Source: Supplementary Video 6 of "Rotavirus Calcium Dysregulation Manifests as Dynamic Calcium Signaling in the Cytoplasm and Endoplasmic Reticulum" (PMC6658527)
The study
The authors make cell lines and human intestinal enteroids that stably express genetically encoded calcium sensors, infect them with rotavirus, and film calcium in individual cells over many hours of infection.

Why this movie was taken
To follow calcium in two compartments of the same cells at once. The cells are MA104 (African green monkey kidney) grown as a monolayer, co-expressing RGECO1.2 in the cytoplasm (red, brighter when cytoplasmic calcium rises, dimmer when it falls) and GCEPIAer in the endoplasmic reticulum (green, brighter when ER calcium rises, dimmer when it falls). Three panels side by side: left, mock-inoculated; middle and right, two fields inoculated with rotavirus strain SA114F at MOI 1 (multiplicity of infection). Widefield epifluorescence, 1 image per 2 min, from about 2 to 14 h post-infection. The printed clock (0.0 to 12.5 hours) counts from the start of acquisition, not from infection. Scale bars 25 µm.

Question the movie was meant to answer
How do cytoplasmic and ER calcium behave over time in mock and rotavirus-inoculated cells, and how do the two signals relate within a cell?

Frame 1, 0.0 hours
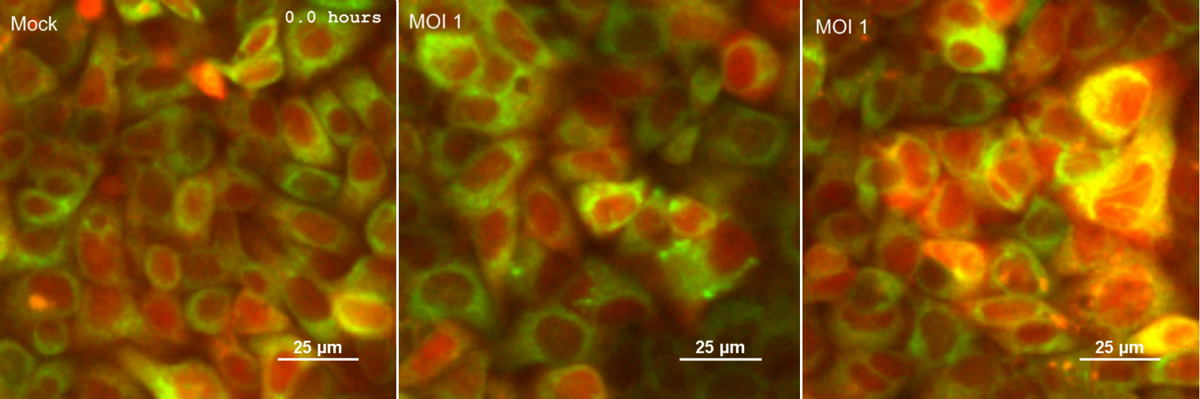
These monkey kidney epithelial cells keep calcium in two very unequal pools: in mammalian cells generally, free calcium is near 100 nM in the cytoplasm and hundreds of micromolar in the ER. SERCA pumps load the ER, while leak and IP3 receptors release calcium from it. When the store runs low, STIM1 opens Orai channels in the plasma membrane to allow refilling. Rotavirus attacks this balance with NSP4, known from other work as a viroporin that leaks ER calcium, so the experiment asks whether store loss and cytoplasmic rises occur together in the same cell.

At about 2 h post-infection, the stores appear filled in mock and inoculated fields alike. GCEPIAer outlines the nuclei and spreads through the surrounding ER; in one large cell it also crosses the nuclear region as bands, probably nuclear envelope folds or boundaries between lobes or several nuclei. RGECO1.2 is conspicuous over the nuclei, where there is little ER signal; the sensor probably enters them.

Cells differ widely in brightness, and a few in the second inoculated field are strong in both sensors. High expression probably explains these better than infection, since neither sensor is ratiometric and little NSP4 should exist yet. Each cell's change from its own baseline will be the informative measure. At MOI 1, roughly a third of cells may escape initial infection.

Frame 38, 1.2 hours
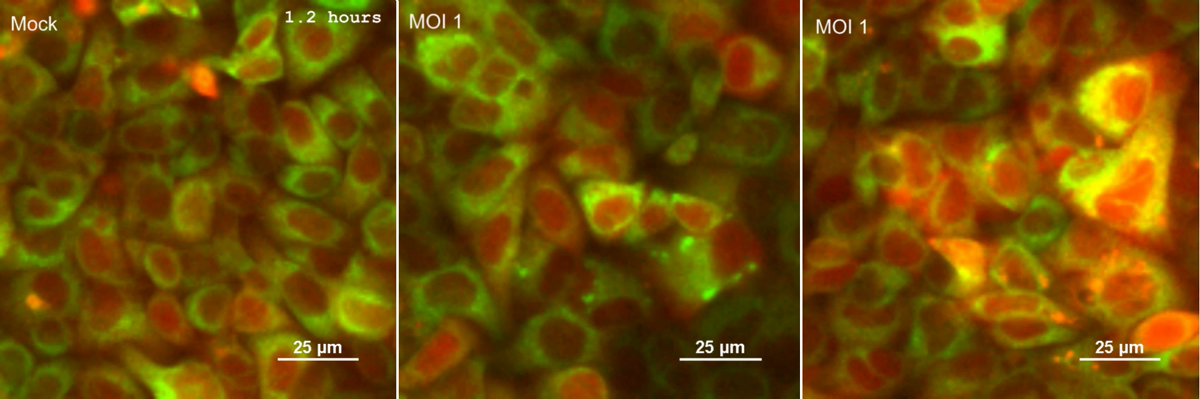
Most cells still hold their resting calcium balance at about 3.2 h post-infection. In mock and inoculated fields alike, GCEPIAer still surrounds the nuclei, so there is no general store loss, as expected while little NSP4 has been made. RGECO1.2 dims slowly in every field, mock included, which points to photobleaching rather than falling cytoplasmic calcium.

One strongly expressing cell at the edge of the second inoculated field departs from this. Its perinuclear GCEPIAer falls in steps, to about 80% of its start at 0.7 hours and about 60% now, with the largest share in the last 12 minutes. Its ER has probably lost calcium. Its RGECO1.2 is clipped throughout, so a cytoplasmic rise would be hidden. Focus or bleaching would not easily dim just one sensor in steps in one cell.

Early NSP4 leak is possible, but IP3-receptor release or stress in this cell would look the same. Refilling by SERCA would favour a transient release, whereas persistent depletion would favour a continuing leak. Its large, bright neighbour has lost only about a tenth of its ER signal. Elsewhere in this field a single cell brightens briefly in RGECO1.2 at 1.1 hours, an isolated transient.

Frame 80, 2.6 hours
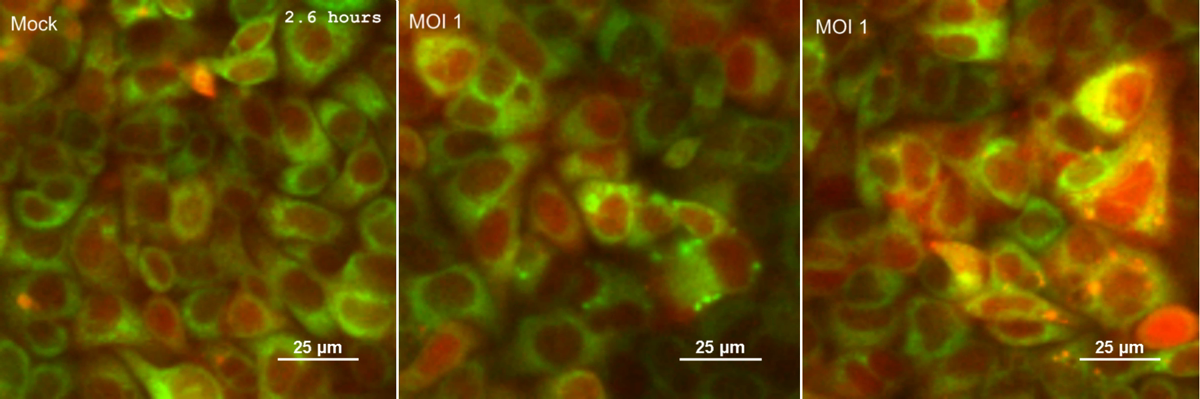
Cytoplasmic calcium rises abruptly in one cell of a cluster in the first inoculated field. For over an hour its RGECO1.2 was modest, then in this single image it stands about 60% above the image two minutes earlier, through nucleus and cytoplasm. GCEPIAer stays strong around the nucleus, within about 5% of before, so this rise comes without obvious store emptying. A nearby cell at the field's edge also brightens, while the others in the cluster stay near baseline. A brief IP3-receptor release, plasma-membrane entry or a signal passed between cells could each do this; at about 4.6 h post-infection, early NSP4 action is possible but unproven.

In the second inoculated field, the edge cell stays ER-depleted, at under half its starting GCEPIAer, with strong RGECO1.2, and becomes more compact. Failure to refill for over an hour favours a sustained leak or damage over a transient release. Its large, strongly expressing neighbour has now lost about 30% of its GCEPIAer, even in cytoplasm far from the nucleus. Mock GCEPIAer hardly changes over the same time, so bleaching does not explain this and slow store loss is the better reading. Mock cells show no comparable change.

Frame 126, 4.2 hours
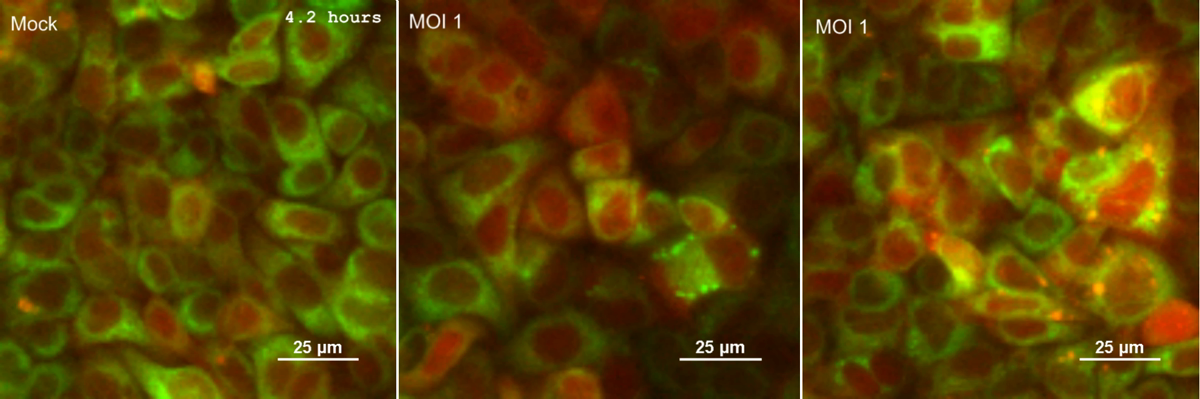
Nearly the whole first inoculated field empties its stores at once at clock 3.8 hours. GCEPIAer falls by almost half across the field while RGECO1.2 rises through most cells, and the ER signal largely returns in the next image, two minutes later. Cytoplasmic and ER calcium move in opposite directions and neither the mock nor the second field changes, so this is shared store release with fast SERCA refilling, not an exposure shift.

Smaller events follow. Several lower cells brighten at 3.9 hours, and by 4.2 hours the upper group and the cell beside it brighten as their GCEPIAer drops sharply. Such grouping suggests a signal passing between neighbours. In other work rotavirus-infected cells release ADP, which acts on P2Y1 receptors of neighbours (PMC7891116), so responders need not be infected. The images are too sparse to show a source.

In the second field, the edge cell remains ER-depleted at about 6 h post-infection. Its large neighbour keeps its reduced GCEPIAer, now drawn into bright clumps beside the nucleus while the spread-out signal stays low, so its store loss persists and its ER may be reorganising. Its RGECO1.2 also falls, but mock cells fade similarly, so that is mostly bleaching. Mock cells stay quiet apart from rare faint blips.

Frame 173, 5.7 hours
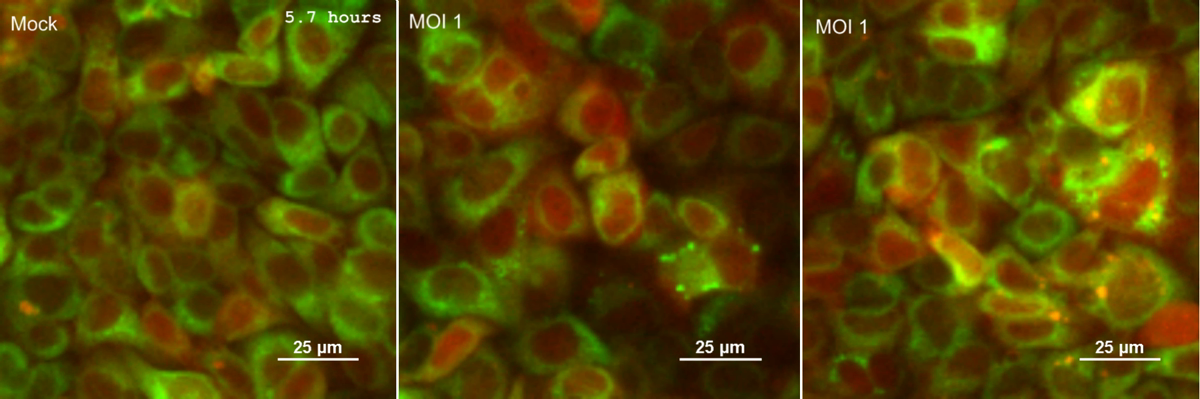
Cells in the first inoculated field now cycle between store release and refilling. The upper group and the cell beside it regain most of their GCEPIAer within about four minutes of the drop at 4.2 hours, then lose it again with much of the field at 4.3–4.4 and at 4.7 hours, recovering within minutes. The drops are therefore recoverable releases rather than a fixed leak, with SERCA, supported by store-operated entry, probably restoring the store. The compact pair brightens in RGECO1.2 at 4.4 hours, near the end of that longer dip, and again with the upper group at 5.0 while ER signal stays strong. The cell beside the group brightens on its own at 4.9 and 5.7 hours, so each cell also has its own timing.

The second inoculated field joins in. One cell on its left side rises at 5.0 hours, and at 5.3 and 5.4 hours a whole group there brightens strongly in RGECO1.2, twice within about four minutes with recovery between. ER signal dips only modestly, so entry may add to partial release. The right side of the field stays quiet, so the signal is local. The edge cell still has not refilled, at about a third of its starting GCEPIAer.

NSP4 at about 7.7 h post-infection could drive repeated release, directly or through neighbours. Mock cells show no comparable cycling.

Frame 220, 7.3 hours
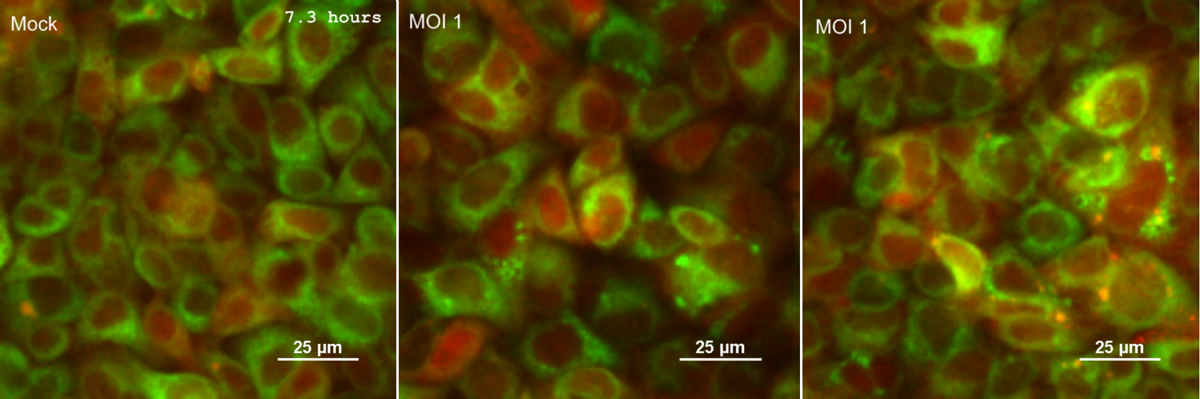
A cell in the second inoculated field probably dies, just after a wide calcium rise around it. At 6.4 hours RGECO1.2 jumps through the right half of the field, with GCEPIAer falling by about a fifth across the field in the next image. In that same next image the long-depleted edge cell loses its sharp outline and its GCEPIAer suddenly rises by two thirds. Both sensors then fade over about half an hour, leaving debris. Membrane rupture, letting external calcium reach the ER sensor, would explain this better than SERCA refilling; detachment is the alternative. The order suggests its collapse did not start the rise, but earlier leakage could have.

The field's large, store-depleted cell now carries GCEPIAer in ring-shaped compartments. They resemble the viroplasm-associated membranes in this study's separate ER recording, so this cell is probably infected.

In the first field, the upper group, compact pair, triangular cell and a lower-edge cell rise together at 6.3 hours, and stores dip as much as 40% by the next image. The triangular cell then fires repeatedly up to 6.6 and again at 6.8 hours, returning to baseline between. At 7.0 hours GCEPIAer drops across the field with little RGECO1.2 change and recovers by 7.1, so SERCA still works at about 9 h post-infection. Mock cells show no comparable cycling.

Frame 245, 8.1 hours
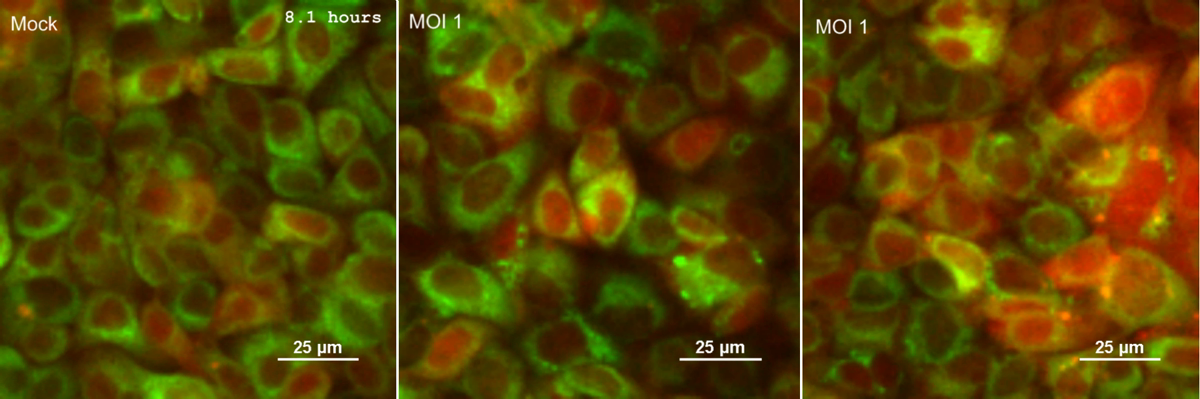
Many cells in the second inoculated field raise cytoplasmic calcium together, and this is the latest of several shared events. At 7.5 hours the large upper cell and the cell below it lose 35–45% of their GCEPIAer with little RGECO1.2 rise. At 7.8 hours RGECO1.2 jumps across more than half of the field. A smaller set on the right follows at 7.9, and at 8.1 hours most of the right side and a pair below brighten again. In the large upper cell, perinuclear GCEPIAer falls by about 40% as RGECO1.2 fills nucleus and cytoplasm, which points to store release. Its neighbours lose less ER signal, so entry or partial release may contribute.

The ringed cell looks dim but responds: its RGECO1.2 rises by about a third from a low baseline and its ER signal falls slightly, so it probably just expresses little cytoplasmic sensor.

Spread between cells is likely, probably by ADP acting through P2Y1 and IP3 receptors, as in other work (PMC7891116, PMC10790754), but it is too fast here to identify a sender or wavefront.

In the first field, a lower-edge cell peaks at 7.4 and 7.7 hours, and the compact pair fires at 7.7, 7.9 and 8.0, returning to baseline between. This cycling at about 10 h post-infection fits NSP4-driven signalling. Mock cells stay quiet.

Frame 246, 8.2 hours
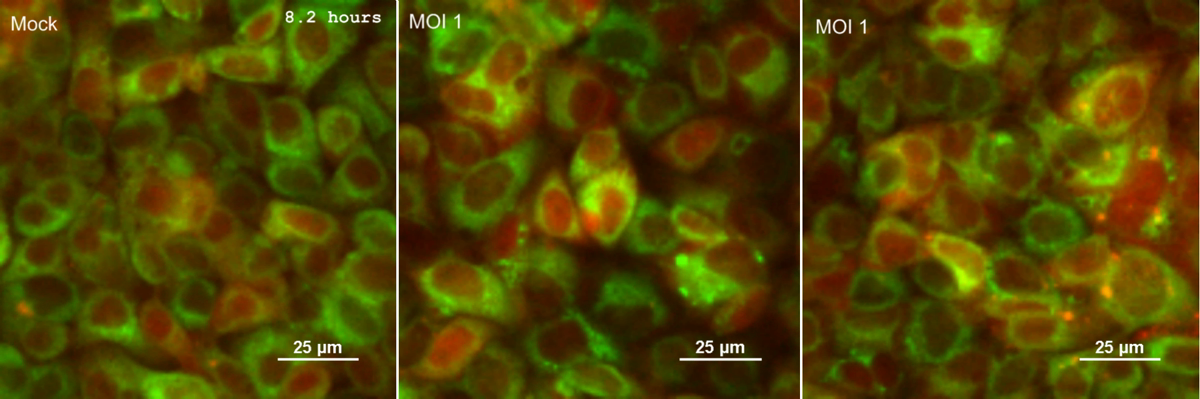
The cells of the second inoculated field end their shared calcium rise within about two minutes, and their stores begin to refill. In the large upper cell, RGECO1.2 falls back to its baseline through nucleus and cytoplasm as GCEPIAer returns around the nucleus and in bands across it, regaining about half of what it lost. This opposite movement in one cell supports the release reading: the release channels probably close, SERCA pumps calcium back, and plasma-membrane pumps export some, with store-operated entry likely topping up the ER.

The cell below it, with a crescent of ER, also regains about half of its smaller loss, so its store had emptied only partly. The cell at the field's right edge and the large cell with ring-shaped ER compartments both return to their own baselines; the latter still looks bright because it expresses much sensor, not because it clears slowly. The ringed cell's small rise also ends.

Such quick recovery suggests responders whose ER still holds calcium, whether uninfected or not yet overwhelmed by NSP4; the frames cannot say which. In the first field the compact pair rests between spikes, and mock cells remain quiet.

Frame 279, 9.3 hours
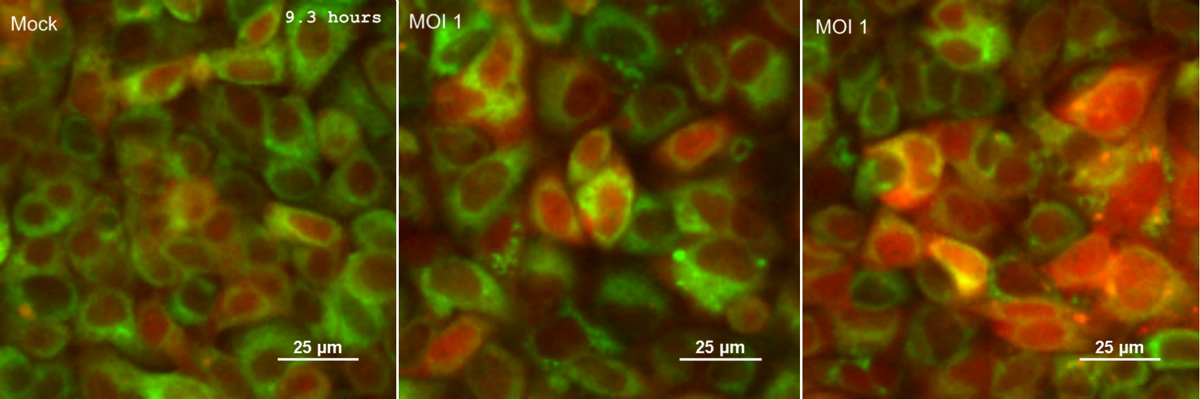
The second inoculated field releases calcium as a group again, after several shared events since 8.2 hours. RGECO1.2 rebounds on the right at 8.2 hours, within about two minutes of the last recovery. At about 8.9–9.0 hours GCEPIAer falls by a quarter across the field and by 30–45% in many cells, the deepest store loss here so far, with a broad but modest RGECO1.2 rise; most stores refill within about four minutes. At 9.2 hours the left crescent-shaped cell, its lower neighbour, the compact bright cell and the large upper cell brighten. By 9.3 RGECO1.2 rises strongly in most of the field.

The large upper cell's GCEPIAer was still high during its rise just before, then dropped within two minutes and stays low, so store loss follows the first cytoplasmic rise there. The ringed cell loses about a quarter of its GCEPIAer while its dim RGECO1.2 gains about 40%, again favouring low sensor expression.

In the first field, stores drop by about a quarter at 8.4 hours, up to half in the compact pair, and mostly recover within minutes. That pair then peaks at 8.5, 8.7, 8.9 and 9.2 hours. SERCA still refills the store, and recurrence without comparable mock activity at about 11 h post-infection fits NSP4-driven signalling, probably relayed between cells by ADP.

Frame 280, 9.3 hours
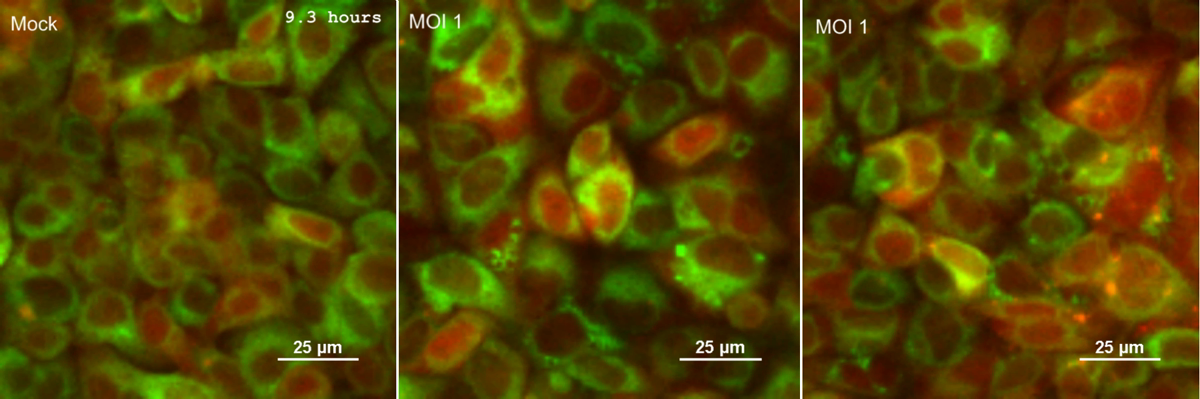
This shared release is ending within about two minutes, and most responders in the second inoculated field are already refilling their stores. The large lower cell and its neighbour lose most of their RGECO1.2 rise while perinuclear GCEPIAer returns as a thin rim, and the cell below the large upper cell regains nearly all of its ER signal. Release channels have probably closed, leaving SERCA and plasma-membrane pumps to clear the cytoplasm.

The ringed cell recovers almost all of its GCEPIAer as its RGECO1.2 falls back by about a quarter. Its store loss was therefore reversible and tied to a real cytoplasmic rise, which its low sensor level makes hard to see.

Recovery is uneven in the store rather than the cytoplasm. The large upper cell's RGECO1.2 is nearly back to its level before the peak, as is the right-edge cell's, yet its GCEPIAer stays at about two thirds of the filled level of minutes before. Export may outpace SERCA refilling there, or its release may continue at a low rate; an NSP4 leak would do this, but that is a guess.

In the first field, GCEPIAer rises again in the compact pair and the upper group after a dip at 9.2 hours. Mock cells stay steady, against a general imaging shift.

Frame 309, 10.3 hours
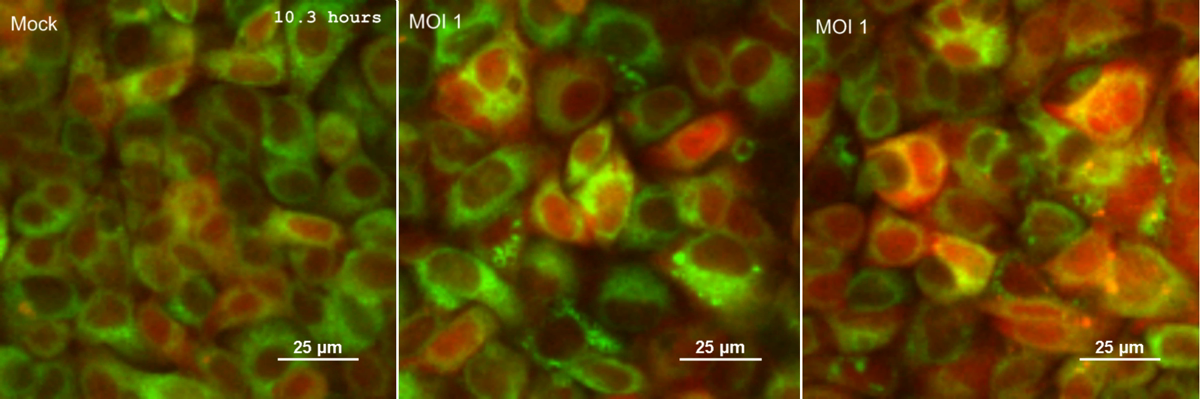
Cells in the second inoculated field now fire several times an hour, with shared rises often only 6–20 minutes apart. RGECO1.2 rises in the large upper cell at 9.4 hours, across three quarters of the field at 9.5, in the large lower and right-edge cells at 9.7, across most of the field at 9.8, and again in large groups at 10.1 and 10.3. Traced cells average about four rises an hour, against one or two before 8 hours. Perinuclear ER signal dips around several peaks but is not lost, so partial release, probably with store-operated entry, fits better than full emptying. The right-edge cell fires in the same way and settles between peaks, although its resting RGECO1.2 creeps up.

In the first field, the triangular cell beside the compact pair peaks at 9.5 hours and the lower-edge cell at 9.6. Stores then dip at 9.6 and 9.8 and recover, and few cytoplasmic rises follow. A nearby elongated cell has a rising RGECO1.2 baseline while its GCEPIAer fluctuates without a lasting fall, so it still refills; entry or a sustained leak balanced by SERCA could hold its cytoplasm high.

At about 12 h post-infection, accumulating NSP4 could shorten the cycles and raise the baseline. Mock cells stay quiet.

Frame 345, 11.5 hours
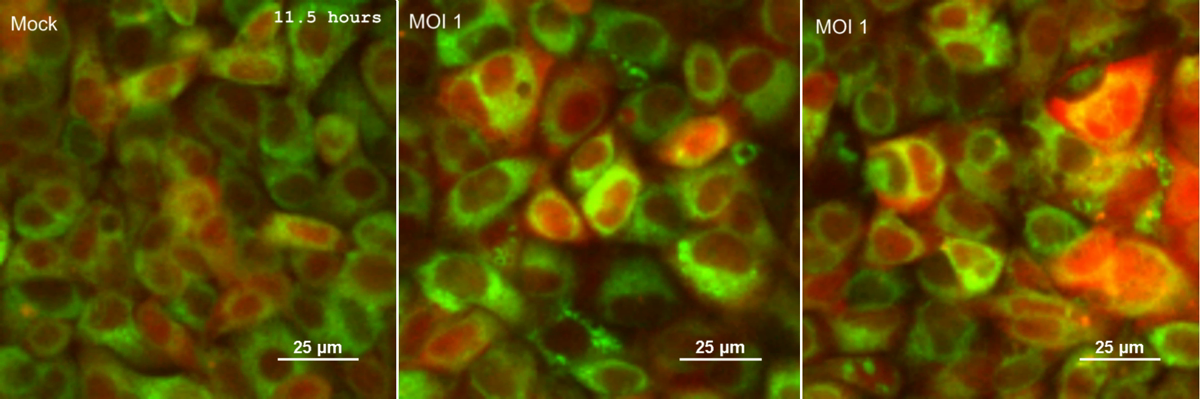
The second inoculated field keeps releasing or admitting calcium in overlapping groups. Over half of the field rises at 10.6 hours, the large upper cell again at 10.7 and 10.8, and the lower cells at 11.1. RGECO1.2 then climbs in the large upper cell and, strongest, in the left crescent-shaped cell at 11.3. By 11.5 the crescent cell is back at baseline with its ER rim clear, while the large upper, large lower and right-edge cells become strongly bright. This order fits a relayed signal, though shared timing by chance is possible. GCEPIAer persists around the nuclei of the lower cells and dips only modestly in the upper cell, so plasma-membrane entry probably adds to partial store release.

The pace is about the same as in the hour before, near four rises an hour per cell, so cycling has levelled off rather than kept accelerating. The right-edge cell takes part and recovers between rises, which argues against a constant leak there.

In the first field, the upper group and compact pair rise together at 10.5 hours as their GCEPIAer falls, and recover by 10.7. Rises then become rarer there while ER signal strengthens. The elongated cell keeps high RGECO1.2 and gains ER signal, so refilling continues at about 13.5 h post-infection. Mock cells stay quiet.

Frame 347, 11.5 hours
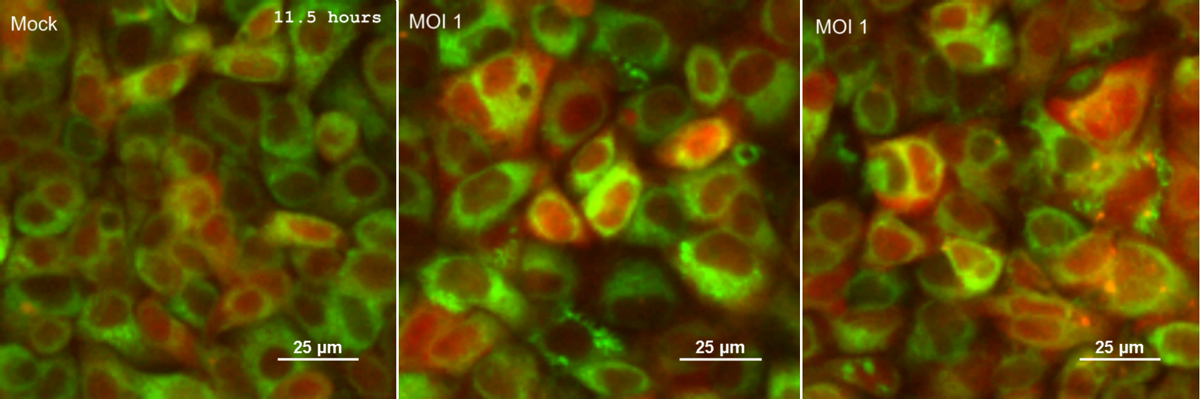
The cells of the second inoculated field clear this calcium rise quickly but on individual schedules. The large lower cell and its neighbour lose nearly all of their RGECO1.2 rise within about two minutes, and the right-edge cell takes about four. The large upper cell stays high through the first step and falls only in the second, while its GCEPIAer drops by about a fifth from its level at the peak. Its store loss therefore follows the cytoplasmic rise, perhaps because release continues while pumps at the plasma membrane already clear the cytoplasm.

The lower cells' ER rims stand out mainly because cytoplasmic signal drops, with little clear gain in GCEPIAer. That fits a rise with only modest store loss, cleared by SERCA and plasma-membrane pumps; brief emptying between images remains possible.

In the first field, one RGECO1.2-rich cell brightens and eases within the same minutes, while a lower-corner cell brightens and stays raised. Activity therefore continues at about 13.5 h post-infection, against quiet mock cells.

